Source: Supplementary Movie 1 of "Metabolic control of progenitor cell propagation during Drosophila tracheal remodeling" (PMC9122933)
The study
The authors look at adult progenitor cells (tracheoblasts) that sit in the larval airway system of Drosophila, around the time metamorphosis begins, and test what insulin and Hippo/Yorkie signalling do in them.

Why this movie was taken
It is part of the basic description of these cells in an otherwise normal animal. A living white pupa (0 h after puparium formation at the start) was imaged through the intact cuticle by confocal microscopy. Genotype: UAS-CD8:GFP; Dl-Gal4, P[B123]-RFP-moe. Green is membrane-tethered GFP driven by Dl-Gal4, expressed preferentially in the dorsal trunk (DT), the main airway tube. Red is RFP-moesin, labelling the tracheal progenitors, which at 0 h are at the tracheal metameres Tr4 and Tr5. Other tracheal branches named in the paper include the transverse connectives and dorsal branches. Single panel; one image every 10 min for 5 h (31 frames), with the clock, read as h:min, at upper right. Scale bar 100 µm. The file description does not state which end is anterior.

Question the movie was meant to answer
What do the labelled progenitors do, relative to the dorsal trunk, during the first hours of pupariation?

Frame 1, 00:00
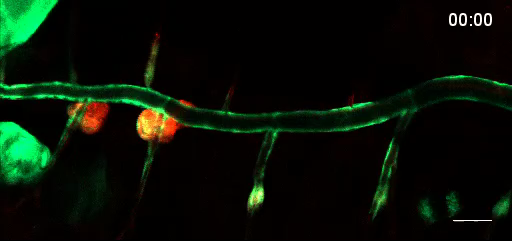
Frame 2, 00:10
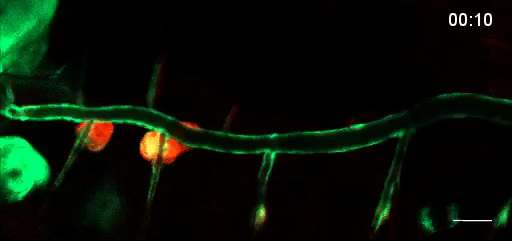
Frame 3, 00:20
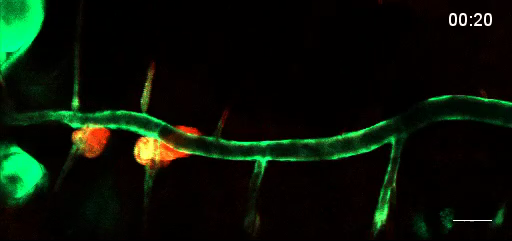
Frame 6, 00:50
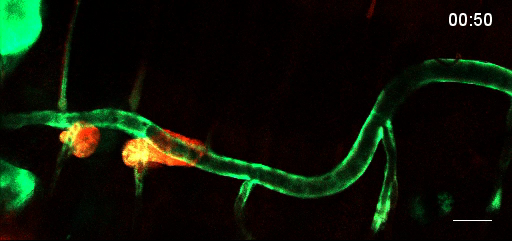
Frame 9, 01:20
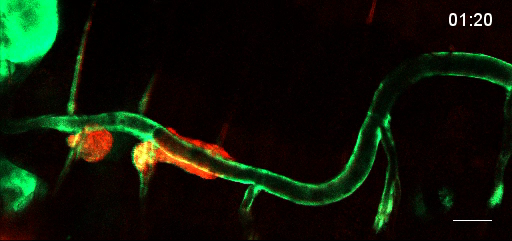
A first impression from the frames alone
Progenitors carrying both labels tend to stay at the connective while those with mainly RFP lead the migration. Seen: in the second niche, GFP overlap is strongest at the connective from the start and remains in the rear remnant, whereas the advancing sheet is mainly RFP. The first niche has a small lobe on the far side of its connective from the main mass. That lobe stays there and shows increasing GFP overlap by about 02:20-03:20 as the main mass spreads away. Inference: Dl-Gal4 activity, possibly reflecting Delta expression, may mark a resident subset that differs from the migrants. Overlying connective cells could produce the same overlap, so this is a hypothesis.

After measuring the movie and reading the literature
Dl-Gal4-bright progenitors trail as GFP-dim cells lead
In one filmed fly pupa, progenitor clusters on the airway are already patterned when migration starts: cells far from the main tube carry a brighter Dl-Gal4 reporter and trail behind dimmer cells, which fits known zones of the cluster and does not show that Delta holds cells back.

No cell could be tracked, Delta was not perturbed and no section through the clusters exists, so whether double-labelled cells choose to stay is untested. What can be seen is where reporter brightness lies.

At the start of metamorphosis, tracheal progenitors leave two clusters and crawl backward along the dorsal trunk. In the second cluster of this one animal the pattern is real: the rear exceeds the migrating front in green/red in 16 of 16 measured frames, at least twofold in 12, with clipped pixels and trunk wall excluded. The bright lobe is a rounded body beside the connective lumen, red as well as green. In the first cluster, hand-placed regions show the far-side lobe above the trunk-side mass in 11 of 11 frames. Fig. 1b, a separate fixed sample, shows distal co-label and trunk-side magenta in 2 of 2 clusters. The difference therefore precedes migration.

Several measurements go against the stronger claim. Rear against the whole sheet is twofold in only 6 of 16 frames and nearly equal at 1:20 with strict masking (0.51 versus 0.47). A bright share appears in the sheet at 1:20-2:00 and survives stricter wall exclusion. Bright pixels go from 626 at 0:20 to 689 at 2:00 and 120 at 5:00. The sheet is not GFP-free. The small lobe of the first cluster shows no net gain: its ratio begins near 0.8, dips and recovers to 0.69, beside a green connective. Cells may be leaving, silencing or diluting the reporter.

Movie 2, with a cell-cycle reporter, offers a parallel but not a repeat: cycling cells lie distal and rearward in 22 of 22 cluster-frames, one of them a tie along the trunk axis. In the second cluster they too leave the connective by 5 h. The paper says proliferating cells reside in the niche, and says nothing of Dl-Gal4 in progenitors in the passages found.

The ordinary explanation is zonal patterning. Cells nearest the trunk form a Cut-free, FGF-receptor-positive, non-dividing zone (PMC7050688). The nearest paper, PMC10917797, finds a Cut-positive subset, migration restrained by Cut, and Notch activity in a subset. Near cells first, far cells last would give what is seen. That Dl-Gal4-bright cells are the Cut-positive or cycling zone is inference. What is left as new is only that Dl-Gal4 brightness follows this axis and the order of exit.

Deciding test: Dl protein, Cut and Fucci in one animal, photoconverted distal cells followed for 5 h, and Delta removed from that zone alone.

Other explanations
1. A resident Delta-expressing subset actively retained by Notch signalling: about 12%. For: bright patch still at the connective at 5 h, 1 of 1 measured remnant; Notch supports Cut, and Cut slows migration. Against: GFP decay and the bright share in the sheet; position alone predicts who leaves last; Gal4/CD8-GFP perdures and is not Delta protein (established knowledge). Untested: no perturbation.
2. GFP only in overlying or underlying connective epithelium: about 10% as sole cause. For: the connective is GFP-positive and crosses the lobes, and no optical sections are available; it may dominate the late niche-1 signal. Against: bright round body outside the lumen walls with matching red; co-label inside 2 of 2 clusters in Fig. 1b.
3. Thickness, clipping or channel lag: about 8% as sole cause. For: red clips, lag up to 4 px, rear red also falls. Against: unclipped ratios keep rear above front in 16 of 16 frames.
4. Reporter turned off or diluted on migration: a contributor. For: sheet and front ratios decline with time (front 0.35 at f3 to 0.17 at f31). Against as sole cause: the difference exists at frame 1.

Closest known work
Nearest opened: PMC10917797 (terms plus two long passages; cites this work as ref 31). Same: molecularly distinct progenitor subsets, a Cut-positive one whose factor restrains migration, Notch reporter in a subset, Delta knock-down in SB, TC or DT lowering Notch activity in progenitors. Differs: Delta is described mainly for the trunk; no Dl-Gal4 subset is followed live in the passages read.
PMC7050688 (opened by terms). Same: zones 1-4, zone 1 nearest the trunk Btl-positive and non-mitotic. Differs: no Dl-Gal4 and no live order of exit in the passages read.
PMC4718809 (opened by terms): Delta domains and Notch borders in Tr2; Ser in the spiracular branch. Differs: another metamere, no migration of these clusters.
PMC12148326 (opened by terms): collective migration of the same progenitors, Fat at the leading edge. Differs: no Delta label.
Pitsouli and Perrimon 2010/2013 (PMC2964094, PMC3982146): not in the open collection, known only as cited in PMC7050688. Chen and Krasnow 2014: not found, known only from the peer review file.
LEFT AS NEW: only that Dl-Gal4 reporter brightness follows the distal-proximal axis and the order of exit, in one live animal.

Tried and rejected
Frame-1 ratio as a clean number: rejected, red clipped in 54-61% of both ROIs; unclipped pixels used. My earlier "about twofold at most frames" for rear vs whole sheet: withdrawn, 6 of 16; it holds for rear vs front, 12 of 16. Steady GFP gain in the niche-1 lobe: rejected, non-monotonic and confounded by the connective and lag. Red rim at f7 as a GFP-free layer: rejected, 4 px lag. Wall spill as the whole cause of the bright share in the sheet at f9-13: not supported, it survives stricter exclusion. First lower-edge profile: noisy where it caught connective or wall, replaced by a wall-excluded mask. Movie 3 as a repeat: rejected, no green channel. Whole-field Fucci positions: mixed clusters, redone per niche with hand-set x limits. Trunk brightness as a bleaching control: unusable, changes with movement and focus.

